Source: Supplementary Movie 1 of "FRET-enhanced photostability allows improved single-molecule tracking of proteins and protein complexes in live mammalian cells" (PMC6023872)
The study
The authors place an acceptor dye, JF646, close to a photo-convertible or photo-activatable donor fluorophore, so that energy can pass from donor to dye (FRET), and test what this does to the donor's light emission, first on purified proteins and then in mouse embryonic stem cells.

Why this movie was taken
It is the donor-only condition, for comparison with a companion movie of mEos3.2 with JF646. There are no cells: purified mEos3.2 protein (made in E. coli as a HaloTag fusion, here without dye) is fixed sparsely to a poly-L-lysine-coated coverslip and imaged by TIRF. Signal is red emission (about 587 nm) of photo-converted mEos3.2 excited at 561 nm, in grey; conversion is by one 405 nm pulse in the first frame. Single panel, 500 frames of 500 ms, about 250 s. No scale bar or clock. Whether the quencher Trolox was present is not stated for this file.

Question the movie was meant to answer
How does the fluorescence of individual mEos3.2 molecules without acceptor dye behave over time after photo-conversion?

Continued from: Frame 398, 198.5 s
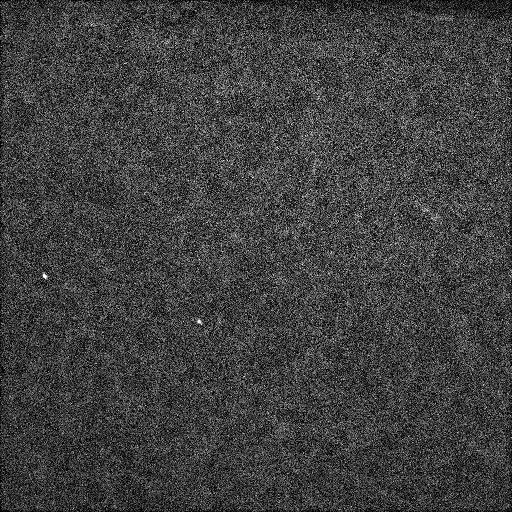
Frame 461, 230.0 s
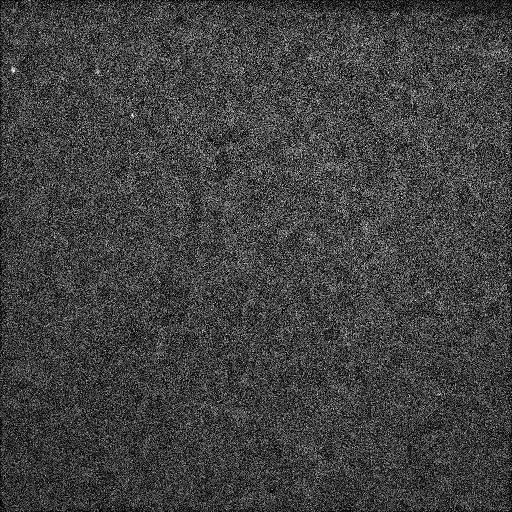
Red mEos3.2 molecules are still returning from dark states nearly four minutes after the pulse. One site, lit at 198.5 and 219.5 s, emits in repeated bursts throughout: at least ten separate flashes between 197.5 and 226.0 s, each half a second to about one and a half seconds long, with dark gaps of half a second to about six seconds. It happens to be dark at 204.0, 209.0 and 214.0 s, so sampling alone would suggest one long gap. Such a series at one position is what a single chromophore cycling between emitting and dark states should give, though a pair cannot be excluded. Another, near the field's edge, flickers from 218.5 s on; it is bright at 219.5 s, dark at 225.0 s and lit more weakly at 230.0 s.

The visible number stays at two or three in most samples, so slow supply still roughly balances loss. About a third of the clear bursts recur at earlier sites. The bright source at 225.0 s is on without a gap from 221.5 to 227.0 s, then ends abruptly, so it was fixed at least that long.

At 212.5 s a smeared, broken streak appears for one exposure only, as if fluorescent material diffused past the surface. Arrival from solution is therefore a real possibility for some new sites.

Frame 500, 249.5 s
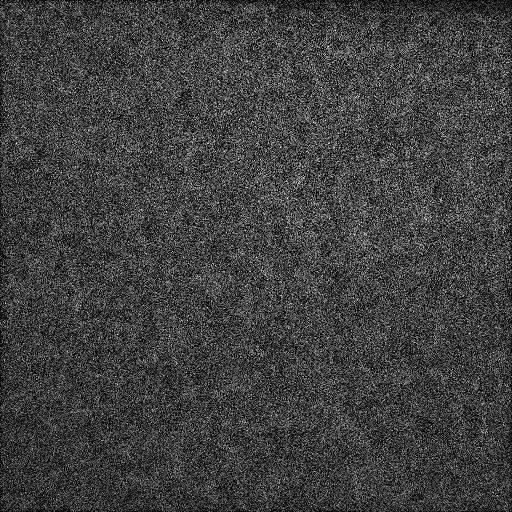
The red mEos3.2 pool ends the movie with no visible emitter at 249.5 s, but this is chance timing, not exhaustion: a bright emitter was lit just one exposure earlier. That emitter, slightly elongated and perhaps a pair, shines at 240.0 s, goes dark, and returns at the same place between 247.0 and 249.0 s, so it is fixed and blinking after seconds of darkness. The near-edge emitter lit at 230.0 s flickers almost continuously, more weakly, until 234.0 s and is gone by 236.5 s. Samples hold three spots at 230.0 s, then mostly one to three. The other late emitters viewed are mostly at new sites, leaving slower dark-state return, late conversion and binding unresolved.

Over the whole movie, donor molecules without JF646 emit mostly in short bursts, about three-quarters of them within one exposure, separated by dark periods from half a second to tens of seconds. The number lit at once falls about tenfold in the first 20 s, probably largely through bleaching, then levels into a sparse tail of two to three per exposure. Nearly a third of the tail's clear bursts are at sites that emitted before. Late bursts are dimmer on average, probably because many are shorter than an exposure, while the brightest still reach the display's ceiling.

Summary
Purified mEos3.2, fixed to glass, emits red after violet light cleaves its backbone beside the chromophore (known from other work). Under 561 nm light, each red chromophore then emits, drops into dark states, or bleaches. About sixty-five spots are lit at the 0.0 s pulse. The visible number swings to about thirty at 1.0 s, nearly forty at 1.5 s and fourteen at 4.0 s. More than half of the spots appearing at 1.5 s are at sites lit at 0.0 or 0.5 s, so much of this is blinking in place. About six spots are lit per exposure between 16.5 and 30 s; bleaching probably drives most of the loss, with long dark states contributing. From 40 s, two to three are lit on average, with at most a slight further decline. Most bursts last one exposure. Late ones are dimmer on average, but the brightest still reach the display's ceiling. Some sites flash repeatedly after 200 s. The last frame is empty, one exposure after a bright emitter.

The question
Without acceptor dye, individual mEos3.2 molecules emit intermittently: output switches on and off abruptly, with about three-quarters of bursts confined to one exposure, a few lasting five to seven seconds, and dark gaps from half a second to tens of seconds. The number lit at once falls about tenfold within 20 s, leaving a sparse tail. The movie answers this partly. Blinking is clear from 1.5 s on, at 145.5–146.5 s, and at one site that flashes at least ten times between 197.5 and 226 s; run-down is clear from 0.0 to 16.5 s. Repeated detection with gaps agrees with single mEos3.2 molecules studied elsewhere (PMC7536177). The movie cannot cleanly separate bleaching from long darkness, show switching faster than 500 ms, or prove that each spot is one protein. Trolox is unstated. In the companion movie with JF646, about a third of the spots present over the first ten seconds remain in number at the end, against under a tenth here, but spot density and display differ between the two.

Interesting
1. Sources lit at the start return after long darkness. The lobed and largest spots of 0.0 s relight at 145.0 and 131.0 s in the same places, and the brightest emitter at 29.5 s was last seen at 0.0 s. Sites lit in the first two seconds hold 22 of 323 clear bursts after 100 s, several times chance. Sure of the overlap; long dark states are the likeliest cause, though the two large spots are probably clusters, where late conversion of a neighbour could also contribute. Test: vary 561 nm power and insert dark intervals.

2. The tail hardly thins after 40 s. Nearly a third of its clear bursts (135 of 465) recur at sites that have emitted before, against about 2% by chance, so dark-state return is one supply. The rest, at new sites, could be first returns, green protein converting without further violet light, or binding; a streak passing at 212.5 s suggests that some fluorescent material is mobile. Fairly sure of the plateau, unsure of the mix. Test: compare no-pulse, protein-free and thoroughly washed coverslips.

3. A few late emitters are steady while most flash: sites on without a gap from 76.5 to 81.0, 112.5 to 119.0, 171.0 to 178.0 and 221.5 to 227.0 s mostly end abruptly. They may be the long end of one on-time distribution, a less blinking form of the protein, or contaminants. This is tentative. Test: collect on-times over many fields, with emission spectra and a protein-free control.

